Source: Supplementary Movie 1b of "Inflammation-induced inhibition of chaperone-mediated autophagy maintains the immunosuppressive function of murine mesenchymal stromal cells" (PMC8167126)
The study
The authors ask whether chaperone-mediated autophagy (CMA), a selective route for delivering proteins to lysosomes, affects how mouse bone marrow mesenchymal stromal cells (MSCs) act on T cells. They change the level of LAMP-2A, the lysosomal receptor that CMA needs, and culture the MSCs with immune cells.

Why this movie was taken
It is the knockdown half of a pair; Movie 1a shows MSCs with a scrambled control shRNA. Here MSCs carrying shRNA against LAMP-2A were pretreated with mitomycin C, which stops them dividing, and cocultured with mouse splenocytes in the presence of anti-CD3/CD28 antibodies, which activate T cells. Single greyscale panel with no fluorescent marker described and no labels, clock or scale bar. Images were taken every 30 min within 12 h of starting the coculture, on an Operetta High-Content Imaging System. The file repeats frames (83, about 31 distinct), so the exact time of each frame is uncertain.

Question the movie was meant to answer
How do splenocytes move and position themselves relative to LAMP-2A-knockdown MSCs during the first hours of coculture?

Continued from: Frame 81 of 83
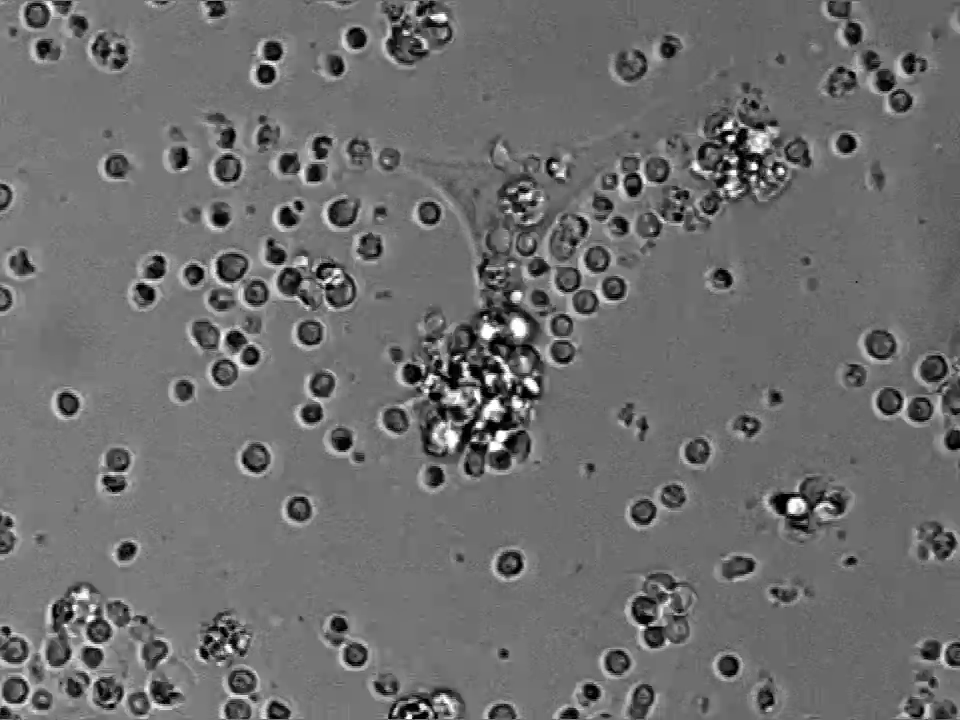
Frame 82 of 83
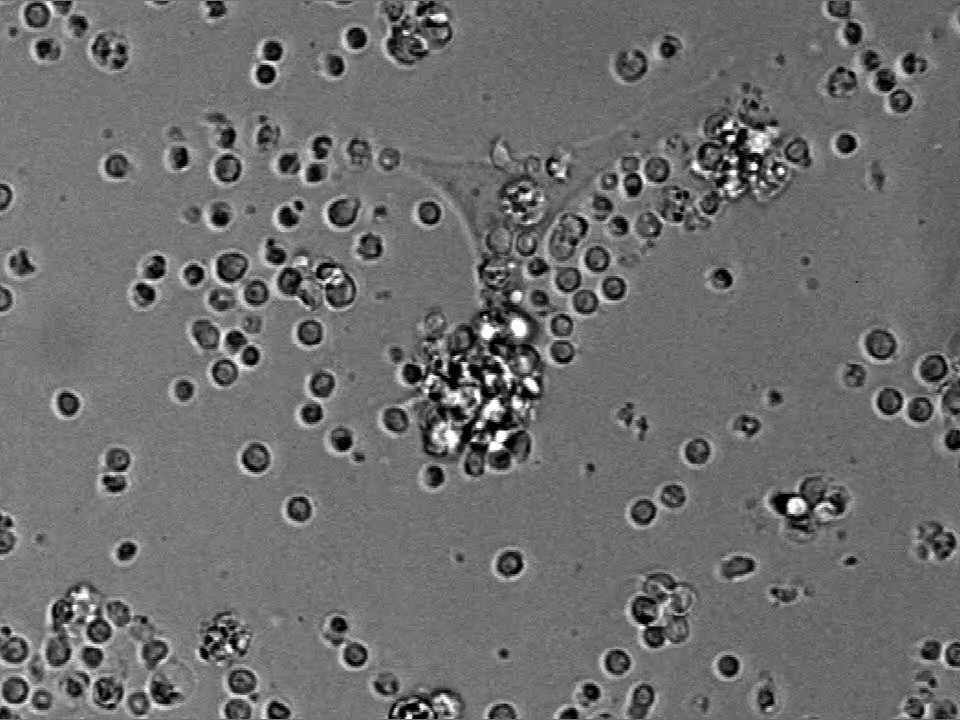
The system shows no change here: every splenocyte, the large pile around the stromal cell's lower arm and the granular cell on its body keep the same positions and outlines. Crawling T cells would normally shift visibly within 30 min, so this is almost certainly a repeat of the same image. The stillness is therefore not evidence of arrested migration or firm adhesion.

The last arrangement in view thus remains splenocytes clustered around one arm, resting on the lower body and crowding the flank that was once bare. It fits local retention by the LAMP-2A-knockdown cell, probably through integrin adhesion, chemokines or both, on top of strong splenocyte–splenocyte adhesion, since clumps also persist away from it. In the scrambled-control movie splenocytes lie on or against the stromal body in every image and large clumps form away from it, so neither feature is special to the knockdown. With one stromal cell per condition, whether lower CMA strengthens retention cannot be judged.

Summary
Anti-CD3/CD28 engages T-cell receptors. In other systems T-cell activation makes T cells stick to one another through LFA-1 and ICAM-1 (PMC6143661), and TNF raises stromal ICAM-1 within about 6 h (PMC7723491). One division-blocked LAMP-2A-knockdown stromal cell stays spread and attached throughout. The file holds only 11 distinct images, each repeated several times. That is about 5 h if they are consecutive 30 min images, or longer if some were left out. Splenocytes begin mostly dispersed, with some clumps already present (image 1, frame 1), and by image 2 many gather loosely between the left and lower arms (frames 6–22). Separate clumps probably merge into a large pile at the lower arm by frame 22. The raft exchanges cells, a temporary clump forms on the left arm (frame 31), and the raft then opens and thins (frames 56–64). Meanwhile the pile shifts toward the stromal body, stretches at frame 64 and recompacts by frame 72. By frame 81 splenocytes touch the lower body and crowd the formerly bare flank. Splenocyte–splenocyte adhesion therefore seems to outlast most individual stromal contacts. CMA activity itself is not visible.

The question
The movie answers this partly. Splenocytes rearrange repeatedly and increasingly occupy the stromal margins. Their movements share no common direction beyond small shifts of the whole field, which favours independent crawling over a bulk current. They first gather loosely on one side (frames 6–22), then line the stromal margins (frames 64–72), and finally crowd the opposite flank and lower body (frames 81–82). The largest pile remains associated with the lower arm from frame 22 onward, while single-cell contacts often look brief. This fits local retention, but the gaps prevent reliable tracking, so directed attraction is unproven.

The scrambled-control movie (13 distinct images) does not show the reverse. Its stromal cell carries splenocytes on or against its body in every image, whereas the knockdown cell's nuclear region stays largely bare until late, and large clumps form away from the stromal cell in both. With one stromal cell per condition, of different shapes and amid different splenocyte densities, and with T cells unidentified, no LAMP-2A effect can be claimed from this pair.

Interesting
The clump at the lower arm moves out and then back. Its centre lies about 7 lymphocyte diameters from the stromal nucleus at frame 1, 14 at frame 22 after the merger, and 7–8 by frame 81. Part of the outward step comes from joining a farther clump. The return could be splenocytes crawling along the arm, or stromal contraction, since the stromal body also appears to shift slightly toward the pile. I am fairly sure of the approach but not of its cause. Membrane-labelled stromal cells imaged every minute, with blebbistatin-treated stromal cells or LFA-1 blockade, would separate these.

The clump I first called free lies beside the edge of the stromal upper arm, which can be followed to it from frame 56. It may be held by a thin stromal sheet, so my evidence for clumping without stromal contact is weaker than I stated. Confidence is moderate to low; membrane dye or reflection-interference imaging would reveal contact.

Granular cells repeatedly visit the pile and stromal edge, and one lies on the body by frame 81. They could be macrophages clearing debris and shaping stromal suppression, or dying cells. Their recurrence is clear, their identity uncertain. F4/80 and annexin V imaging would identify them, and macrophage depletion would test their role.

